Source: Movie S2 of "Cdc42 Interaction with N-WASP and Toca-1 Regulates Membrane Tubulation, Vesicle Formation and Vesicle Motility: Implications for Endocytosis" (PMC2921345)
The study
The authors express fluorescently tagged proteins in cultured mammalian cells and use live imaging and protein-interaction measurements to ask how the small GTPase Cdc42 relates to two partners, Toca-1 (which has a membrane-binding F-BAR domain) and N-WASP (an activator of actin nucleation), and what they do at cell membranes.

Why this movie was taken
It is part of the basic description of living cells expressing both proteins. CHO cells carry mRFP-Toca-1 (red) and GFP-N-WASP (green); yellow is where the two signals overlap. Single merged panel, filmed about 24 h after transfection by TIRF microscopy, which lights only about the first 100 nm above the coverslip. The two channels were taken one after the other, so moving objects may show colour offsets. The caption gives 10 s intervals for 60 min; this file has 21 frames, with a clock from 13:14.882 to 16:36.132 (apparently min:s), so it seems to be an excerpt. Scale bar 10 µm.

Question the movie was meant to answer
What form do the structures carrying Toca-1 and N-WASP take near the cell's lower surface, and do they change over time, and how?

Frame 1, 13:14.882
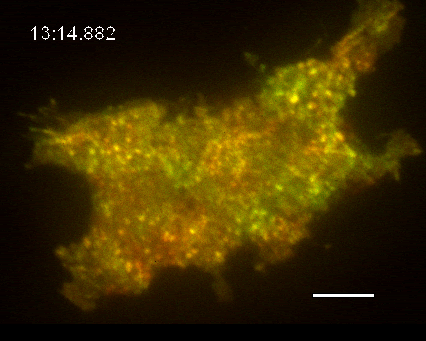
At its lower membrane, this CHO cell holds Toca-1 and N-WASP together in many small clusters, set in a diffuse pool of both proteins. From other work, Toca-1 binds curved, acidic membrane through its F-BAR domain, binds active Cdc42 through its HR1 region, and recruits N-WASP through its SH3 domain. N-WASP is normally folded and autoinhibited; Cdc42-GTP, PIP2 and Toca-1 help open it so that it can drive Arp2/3 to nucleate branched actin. F-BAR assemblies can also mould membrane into tubules, so the film asks whether the pair forms spots, tubules or protrusions here, and how long these last.

The clusters, about a micrometre or less across, are densest in the peripheral lobes, and many carry both markers. The ratio varies by region: N-WASP is relatively enriched in patches of one lobe and near one margin, Toca-1 in others. Short linear or mesh-like signal lies mid-cell, and thin spikes at one tip could be filopodia or retraction fibres. The puncta could be endocytic sites, vesicles or the ends of tubules; one frame cannot distinguish these. Overlap shows that the proteins share a place, not that they bind, and actin itself is unlabelled.

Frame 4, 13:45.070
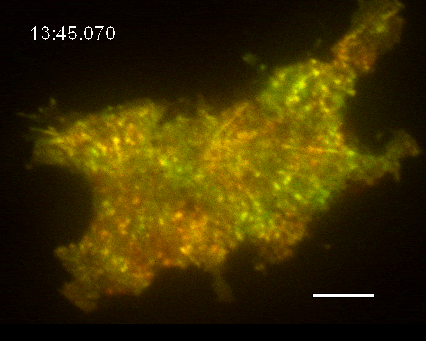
The cell extends a straight Toca-1/N-WASP filament inward from its upper mid-cell margin. It starts as a rod about 2.5 µm long at 13:24, reaches roughly 5.5 µm at 13:35 and 8 µm at 13:45, so it lengthens by about 0.25 µm per second. Microtubules grow at about 0.33 µm per second in other cultured cells (PMC8606533), so a membrane tubule drawn along a microtubule would fit. An existing tubule or actin bundle gaining its coat from one end would look the same. CIP4 and FBP17, close relatives of Toca-1, make tubules when overexpressed, but Toca-1 itself did not in earlier reports (PMC2744924), so the tubule reading stays tentative. A second, relatively Toca-1-rich line forms toward the side protrusion.

Meanwhile most Toca-1/N-WASP puncta turn over or move within 10 s. Some bright puncta reappear at the same spots more often than chance predicts, and the N-WASP-rich and Toca-1-rich regions persist. The cell therefore keeps regional pools while individual assemblies form, disperse, travel or leave the TIRF layer, which 10 s sampling cannot separate. Several puncta in the upper lobe look drawn out into short streaks, perhaps short tubules.

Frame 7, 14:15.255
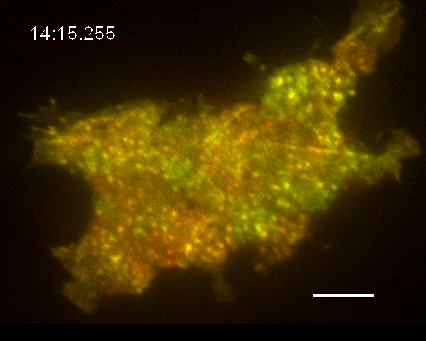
The cell completes its inward-growing filament and then partly takes it apart. The upper mid-cell filament reaches about 10 µm at 13:55. By 14:05 it is broken into segments, and at 14:15 the part near the margin and patches further in still lie along its line. The Toca-1-richer filament toward the side protrusion does the opposite: it extends inward at 13:55–14:05 and is bright near the protrusion at 14:15, perhaps held on a stable track or anchored at the protrusion. So linear Toca-1/N-WASP structures can grow and fragment independently in one cell.

In the upper lobe, the short streaks have given way to round, separate puncta carrying both proteins. Tubules there may have retracted or been cut into vesicles; N-WASP-driven actin assembly is thought to assist scission in other systems. No single streak can be followed breaking up, however, and new assembly could give the same picture.

Most of the cell outline and the N-WASP-rich and Toca-1-rich regions persist, but the upper mid-cell margin, where the oblique filament ends, has begun to draw back.

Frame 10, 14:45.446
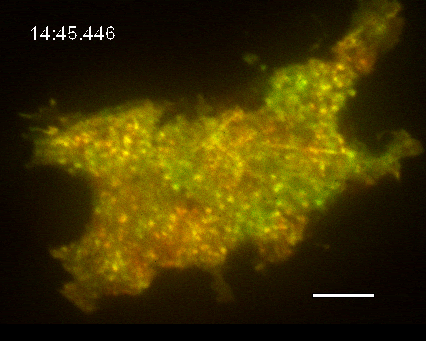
The cell builds its linear Toca-1/N-WASP structures to their fullest extent. The filament toward the side protrusion spans at least 15 µm at 14:25, from mid-cell to the protrusion's base, and keeps its line through 14:45 although its inner half becomes patchy. It has now lasted over a minute. The oblique upper mid-cell filament becomes continuous again at 14:25 along its earlier line, breaks into patches at 14:35 and is partly continuous at 14:45. A stable track beneath, such as a microtubule guiding membrane tubules, would explain this, as would a lasting tubule or actin bundle whose protein coat exchanges or whose segments leave the TIRF layer. The oblique filament's outer end shifts inward together with the retreating cell margin, so the two may be mechanically linked.

The puncta keep turning over or moving. Those in the lobe beside the spikes become brighter by 14:35–14:45. A bright cluster of both proteins stands in the N-WASP-rich part of the upper lobe at 14:25, and that lobe's puncta weaken by 14:45. These opposite changes argue against a uniform focus shift and suggest local differences in cluster assembly or movement.

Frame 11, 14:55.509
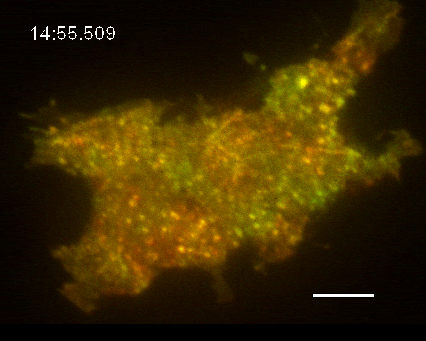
The cell shifts where its strongest Toca-1/N-WASP clusters lie. The upper lobe gains one bright cluster carrying both proteins, over a micrometre across, in its N-WASP-rich part, and puncta sharpen in the Toca-1-rich lower mid-cell. In the lobe beside the spikes, the brightest puncta of 14:45 are gone, although this loss is modest once the dimmer display of this frame is allowed for. Local, short-lived assembly, perhaps through regional changes in active Cdc42 or PIP2, would explain this. The new cluster could also come from merging vesicles or movement into the TIRF layer.

The oblique upper mid-cell filament stays on its line, now about 30 s after it stood out, again suggesting a lasting tubule or track. Beside its outer end the cell margin has retreated by about a micrometre since the start, leaving shallow arches, so the cell is withdrawing or lifting its edge here. The filament toward the side protrusion loses signal in its inner half and keeps its part near the protrusion. The whole cell looks richer in Toca-1 in this frame because each frame is displayed relative to its own brightest spots, so the filament's tint does not show N-WASP leaving before Toca-1.

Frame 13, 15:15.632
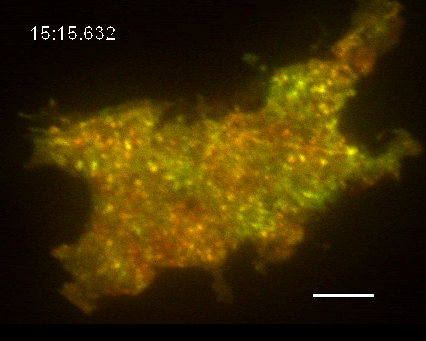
The cell again brightens Toca-1/N-WASP clusters in the lobe beside the spikes, where several puncta strong in both markers stand out at 15:15. The order of arrival cannot be read: this region's balance of N-WASP to Toca-1, relative to the rest of the cell, does not change, and the apparent rise in N-WASP follows the display scaling of each frame.

Elsewhere assemblies decline. The large upper-lobe cluster becomes an elongated patch at 15:05, then smaller N-WASP-rich spots, and most of the bright lower mid-cell puncta from 14:55 lose intensity. Strong clusters therefore come and go in different regions over roughly 10–20 s, through local Cdc42-GTP or PIP2 changes, vesicle movement, or both.

The oblique mid-cell filament loses its continuity while the margin at its outer end stays drawn back. Perhaps the tubule or bundle lost its anchorage or tension as the edge withdrew, though this is only a guess. The filament toward the side protrusion persists as a fine, patchy line, with a bright cluster of both proteins at the protrusion's base at 15:15. This is possibly a tubule tip or anchoring site, though a chance neighbour is equally possible.

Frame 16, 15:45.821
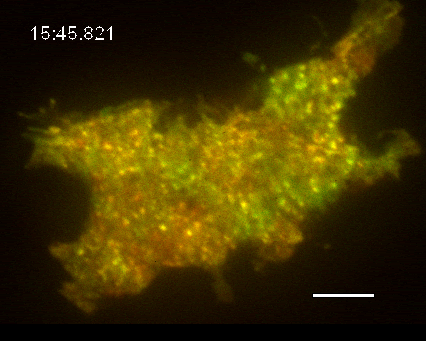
The cell reuses cluster sites as well as filament routes. One spot in the N-WASP-rich part of the upper lobe gathers into a large cluster strong in both markers at 15:35, within about 0.3 µm of the 14:55 burst some 40 s earlier, then returns to a dimmer, N-WASP-rich patch by 15:45. Its signal above the surroundings rises roughly fourfold between 15:25 and 15:35, relative to the cell average. A lasting membrane domain or endocytic hot spot could repeatedly recruit the pair: in other cells, clathrin sites can survive scission, and N-WASP is recruited around that event (PMC3062526). Vesicles arriving at and leaving one site would look similar.

Puncta also strengthen in a row along the margin between this lobe and the side protrusion. The filament there stays faintly visible to 15:35, then is hard to separate from patchy clusters. Short, roughly parallel streaks near the N-WASP-rich lower margin may be tubules or membrane folds.

The cell-wide swing toward Toca-1 at 15:35 and back at 15:45 is best explained by display: the bright cluster sets the scale of its frame and dims diffuse N-WASP elsewhere. The two proteins' regional balance does not change.

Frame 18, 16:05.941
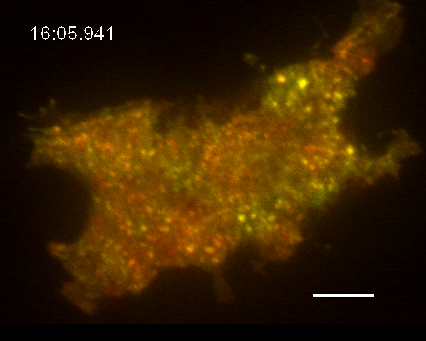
The cell concentrates Toca-1 and N-WASP into a few strong clusters again, mainly in regions already rich in N-WASP. At 15:55 the upper lobe holds only modest spots in a diffuse N-WASP-rich patch; by 16:05 two compact clusters strong in both markers stand out there. One lies within about 0.3 µm of the sites of the 14:55 and 15:35 bursts. This return strengthens the idea of a lasting hot spot that repeatedly gathers the pair, though arriving vesicles still fit. The patchy N-WASP signal near the lower margin likewise resolves into separate puncta, and a bright cluster lies at the base of the side protrusion, where one also stood at 15:15 and 15:35, so this too may be a favoured site. Meanwhile the two brightest lower mid-cell puncta of 15:45 are lost by 15:55, and no long filament is clear.

The fall in diffuse N-WASP at 16:05 does not show the clusters draining a cellular pool. Each frame is displayed relative to its brightest spots, which here are these clusters. They still stand out strongly when measured against the cell average, so the gathering itself is not a product of that scaling.

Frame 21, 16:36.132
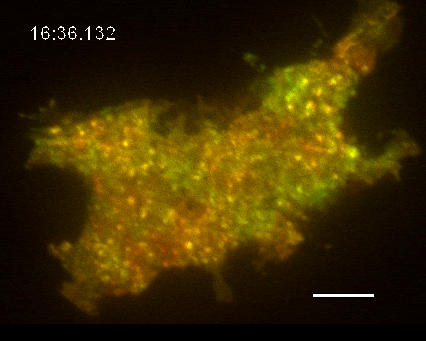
The cell disperses its strongest Toca-1/N-WASP clusters, and more numerous, moderate ones stand out. In the upper lobe, one of the two bright clusters is lost by 16:16. The other shifts by under a micrometre, and by 16:26 an irregular neighbour below it is the brighter of the two; by 16:36 both have given way to several moderate puncta and an N-WASP-rich streak. The hot spot thus stayed occupied for at least 20 s, slightly beyond my 10–20 s estimate. Splitting, vesicle movement or fresh assembly could explain this.

Bright puncta near the lower margin also fade within 10 s, whereas the base of the side protrusion keeps a changing cluster throughout. A short Toca-1-rich streak nearby follows the old filament's route, consistent with a coated tubule remnant. The late, cell-wide N-WASP rise follows the loss of the brightest clusters from the display scale and is not recruitment to the membrane.

Overall, this excerpt shows mainly short-lived puncta with occasional filaments, within persistent regional pools, while the upper mid-cell margin has drawn back into arches and the rest of the outline has moved little. Toca-1 probably gathers N-WASP at transient membrane sites, but actin assembly and endocytosis remain untested here.

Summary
This CHO cell keeps Toca-1 and N-WASP in lasting regional pools at its lower membrane, while individual assemblies change within tens of seconds. From other work, Toca-1 binds membrane and Cdc42-GTP and recruits N-WASP, which drives Arp2/3 actin nucleation once opened (PMC4919469). At 13:14 the pair lies mainly in puncta about a micrometre or less across. From 13:24 to 13:55 a straight filament extends inward from the upper mid-cell margin, from about 2.5 to 10 µm; it then breaks up, re-forms at 14:25 and fades after 14:55. A second filament toward the side protrusion spans at least 15 µm at 14:25 and is visible intermittently to 15:35, with a short streak on its route at 16:36. The upper mid-cell margin draws back by a micrometre or more, mostly between 14:05 and 15:15, while the rest of the outline barely changes. An N-WASP-rich lobe gathers strong clusters of both proteins around 14:55, 15:35 and 16:05–16:26. Toca-1 probably gathers N-WASP at transient membrane sites, and some filaments may be coated tubules, but membrane, actin and Cdc42 activity are not shown.

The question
Near the lower surface, Toca-1 and N-WASP form mostly small puncta, often carrying both markers, plus occasional long filaments and short streaks. These change over time: puncta brighten, fade, move or are replaced, many within 10–20 s, and filaments extend, fragment and recover along the same lines (13:24–14:55, with 14:25 the clearest). The movie answers the question partly. Punctate and linear forms and their turnover are clear, but their identity as vesicles and membrane tubules is inferred. Sampling every 10 s cannot separate movement, assembly, scission and exit from the TIRF layer. In a companion confocal film taken every 2.3 s, also with added N-WASP, most Toca-1 puncta can be followed for about 9 s and drift roughly 0.4 µm in that time, so movement probably causes part of the turnover here. Cell-wide swings between the two markers follow each frame's display scaling and should not be read as recruitment or loss.

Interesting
First, the N-WASP-rich lobe forms strong clusters at one site about 30–40 s apart, repeatedly within about 0.3 µm and more often than chance predicts; the base of the side protrusion may be another such site. This could be an endocytic hot spot, since clathrin sites can survive scission in other cells (PMC3062526), or a local Cdc42/PIP2 feedback loop. I am fairly confident that the site recurs, but not in any rhythm. One-second imaging with clathrin, dynamin and Cdc42-GTP reporters would test it.

Second, the Toca-1/N-WASP balance stays regional from 13:14 to 16:36: the upper lobe remains relatively N-WASP-rich and the lower mid-cell Toca-1-rich despite rapid punctum turnover. Local lipids or binding partners might hold these pools. The pattern is nearly constant, its cause unknown; ratio imaging with a membrane marker, swapped tags and FRAP would help.

Third, the oblique filament lengthens by about 0.25 µm per second, close to microtubule growth in other cultured cells (PMC8606533), and later loses continuity as the margin at its outer end withdraws. A tubule drawn along a microtubule, or a bundle anchored at the edge, would fit. Confidence is low to moderate, and overexpressed Toca-1 did not make tubules in earlier reports, unlike CIP4 and FBP17 (PMC2744924). Labelled tubulin, actin and membrane, followed by nocodazole or latrunculin, would distinguish these.

